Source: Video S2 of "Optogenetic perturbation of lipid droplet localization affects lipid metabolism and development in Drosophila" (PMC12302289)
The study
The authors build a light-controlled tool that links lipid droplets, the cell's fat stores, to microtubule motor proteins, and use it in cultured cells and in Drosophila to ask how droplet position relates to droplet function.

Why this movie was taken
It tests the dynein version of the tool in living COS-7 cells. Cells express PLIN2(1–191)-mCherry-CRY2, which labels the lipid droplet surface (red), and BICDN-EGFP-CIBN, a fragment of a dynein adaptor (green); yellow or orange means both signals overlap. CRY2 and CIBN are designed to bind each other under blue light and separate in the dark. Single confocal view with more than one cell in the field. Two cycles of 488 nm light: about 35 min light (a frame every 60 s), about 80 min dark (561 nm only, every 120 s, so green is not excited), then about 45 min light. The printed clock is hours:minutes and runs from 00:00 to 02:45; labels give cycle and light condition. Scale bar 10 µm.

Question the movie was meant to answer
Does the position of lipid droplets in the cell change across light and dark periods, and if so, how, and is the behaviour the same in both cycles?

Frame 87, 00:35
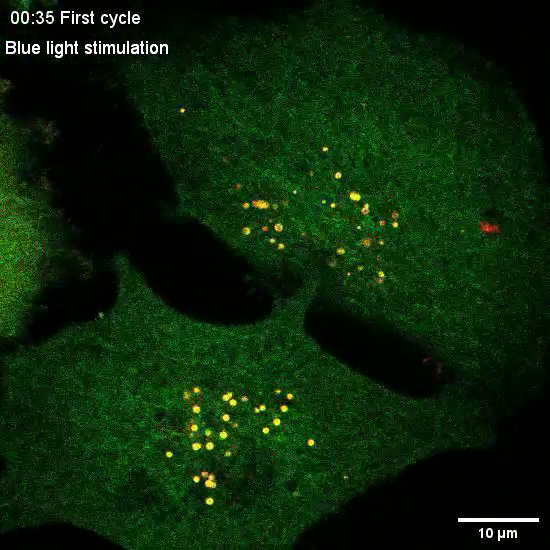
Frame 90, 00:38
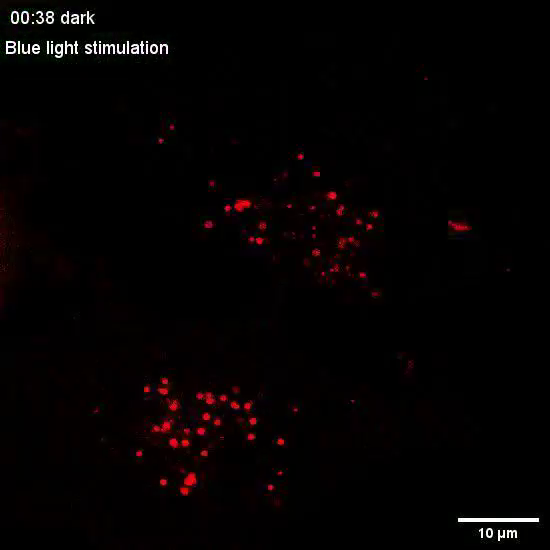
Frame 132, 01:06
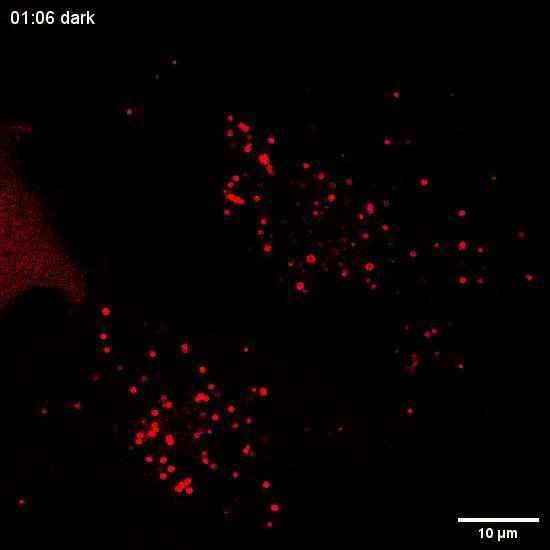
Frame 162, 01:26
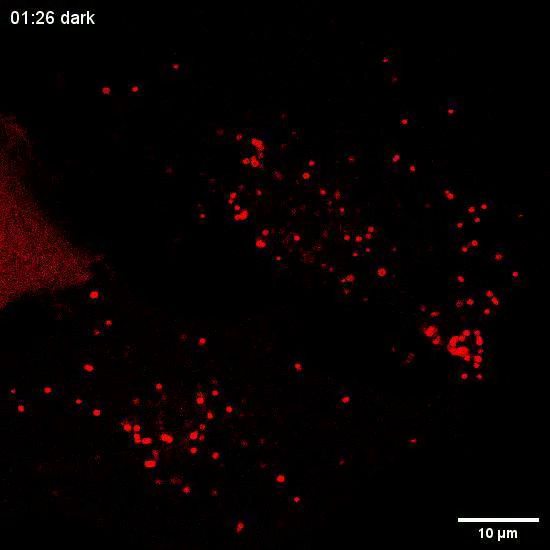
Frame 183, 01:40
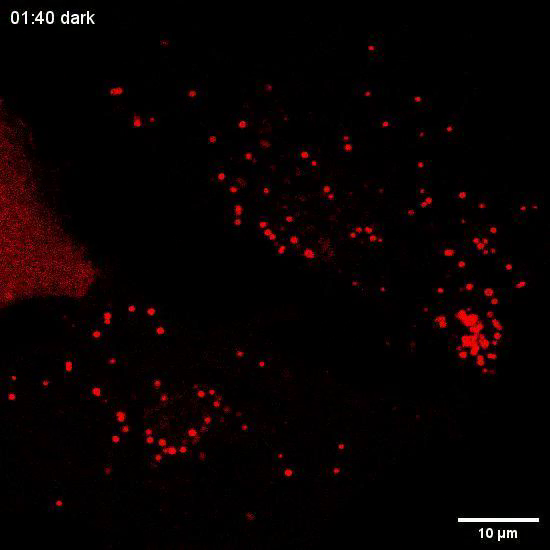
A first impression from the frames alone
The lower cell gathers its droplets much more tightly in the second light period than in the first. Seen: at 00:35 the lower cell's main droplet group is still a loose field roughly 18 by 14 µm across. At 02:33, about the same time after light onset, nearly all visible droplets lie in a clump of roughly 7 µm, and they stay there to 02:45. My summary called the broad outcomes equal, and for this cell that understates the difference. The longer second period cannot explain it, because the clump is already tight at matched time. Inference: the first cycle may leave a memory, such as microtubules refocused on one site, droplets already primed with adaptor or dynactin, or weaker kinesin opposition. A smaller droplet load, or a different focal plane through the same pile, could also give a tighter appearance. The upper cell shows no comparable tightening, so any memory would be cell-specific.

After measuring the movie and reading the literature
Fat droplets bunch tighter the second time
In one of two filmed cells, the fat droplets visible in the imaged slice end up in a clump about half as wide in the second light period as in the first, mainly because far fewer droplets remain outside the same central spot; whether the first pull caused this cannot be told from one slice.

The test that would settle this cannot be run: the movie is one slice, without nucleus, centrosome or microtubule markers. What follows concerns 1 of 2 cells in one movie.

The observation holds. In the lower cell, 28-36 minutes after light onset, the median droplet distance from the cluster centre is 5.6 µm in the first period and 3.0 µm in the second, at matched time and with the same direction at four thresholds. The upper cell stays at 7.1-7.2 µm. The longer second exposure is therefore not the whole cause. Two measures soften the contrast: stragglers keep radius of gyration and r90 from falling below cycle 1 until about 30 minutes, and the second period starts tighter, with about half as many droplets.

The core itself is alike in both cycles. About 14 and 12.5 droplets lie within 5 µm of the core centre; the difference is outside, 19 against 3. The tightest sixteen droplets are equally compact. The core is also at nearly the same place once a field jump of about 3 µm at each light/dark switch, seen in both cells, is allowed for. That jump removes my earlier claim that cluster and nucleus had moved.

Why the outside is emptier is not shown. The slice of this cell holds about half its earlier in-focus red from the start of cycle 2, while the upper cell and the green signal hold steady. In both cycles outer droplets mostly vanish from the slice instead of adding to the visible core, and the nuclear shadow looks different. These favour a sampling difference. But results also went against it: random thinning does not reproduce the effect; 91% of outer droplets clear in cycle 2 against 70% in cycle 1, more than load predicts; and the right-hand group was present when cycle 2 began and then emptied. Real reshaping of this cell remains a strong rival.

A memory of the first pull is possible but has no specific support. The upper cell had the same light history and did not tighten. Video S1, with kinesin, gathers less the second time, and the paper's 10-cell kinesin curve reaches about the same level twice. Its 13-cell dynein curve is slightly higher in cycle 2, within the drawn spread, and the dynein cell in Fig. 2D keeps droplets on both sides of its nucleus in both cycles.

The paper reports reversible, repeatable movement. The nearest outside paper opened, PMC3692517, shows compact droplet clusters that disperse and re-form near the microtubule organising centre. What is left as new is small: one cell cleared its outer droplets more completely the second time, cause untested.

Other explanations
1. Real reshaping of this cell over two hours (nucleus or microtubule focus), not caused by prior light: about 30%. For: more complete clearing of outer droplets than load predicts; changed shadow. Against: the core site is nearly unchanged once the field shift is removed; no marker.
2. Memory of the first activation: about 12%. For: clearing is more complete (91% vs 70%) and the median is smaller from early on; the 13-cell mean is slightly higher in cycle 2. Against: 1 of 2 cells with the same light history; core no tighter; S1 less gathered and the paper's 10-cell kinesin curve reaches about the same level twice (by eye), though that motor is a weak test.
3. Under-counting of crowded droplets in the clump, or fusion: about 13%. Would shift counts, not explain an emptied outside; fusion is not favoured, spot area 0.44 vs 0.35 µm².
4. Longer second period: excluded as the full cause by time matching, though median falls further to 2.4-2.7 µm after 36 min.
5. Bleaching, threshold or field shift: not sufficient; four thresholds agree, upper-cell red is kept, and spread about the cluster's own centre is unaffected by a shift.

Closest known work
PMC12302289 (opened in passages): source paper; same cycles and a slightly higher population mean in cycle 2; measures perinuclear fraction, not compactness.
PMC3692517 (opened in passages): nearest outside paper. Plin1-coated droplets form a compact cluster near the microtubule organising centre, disperse with isoproterenol and recluster, microtubule-dependently. Same: one compact cluster that re-forms. Differs: other trigger and perilipin, and no first-versus-second tightness comparison in the passages read.
PMC2582182 (opened in passages): BicD regulates net droplet transport in fly embryos; no repeated activation.
PMC5601944 (abstract only): CRY2 self-association and CRY2-CIB1 binding.
Eight searches showed no abstract on tighter gathering at a second dynein recruitment. Left as new: only that one cell cleared its outer droplets more completely the second time, in one slice.

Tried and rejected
My first version claimed that the cluster centre and nuclear shadow moved about 7 µm. Withdrawn: most of this is a whole-field jump at the two light/dark switches, present in both cells. It also implied the outer groups were missing from the slice when cycle 2 began. Withdrawn: they were present and then emptied. Load alone and random thinning as full explanation: came out against. Removing the right arc and lower pile from cycle 1 gives 16.0 droplets at 3.20 µm, but that cut was chosen by eye after seeing the result, so it illustrates and does not test. Bleaching, threshold and droplet enlargement: not supported. Radius of gyration and r90 show no tightening before about 30 min.

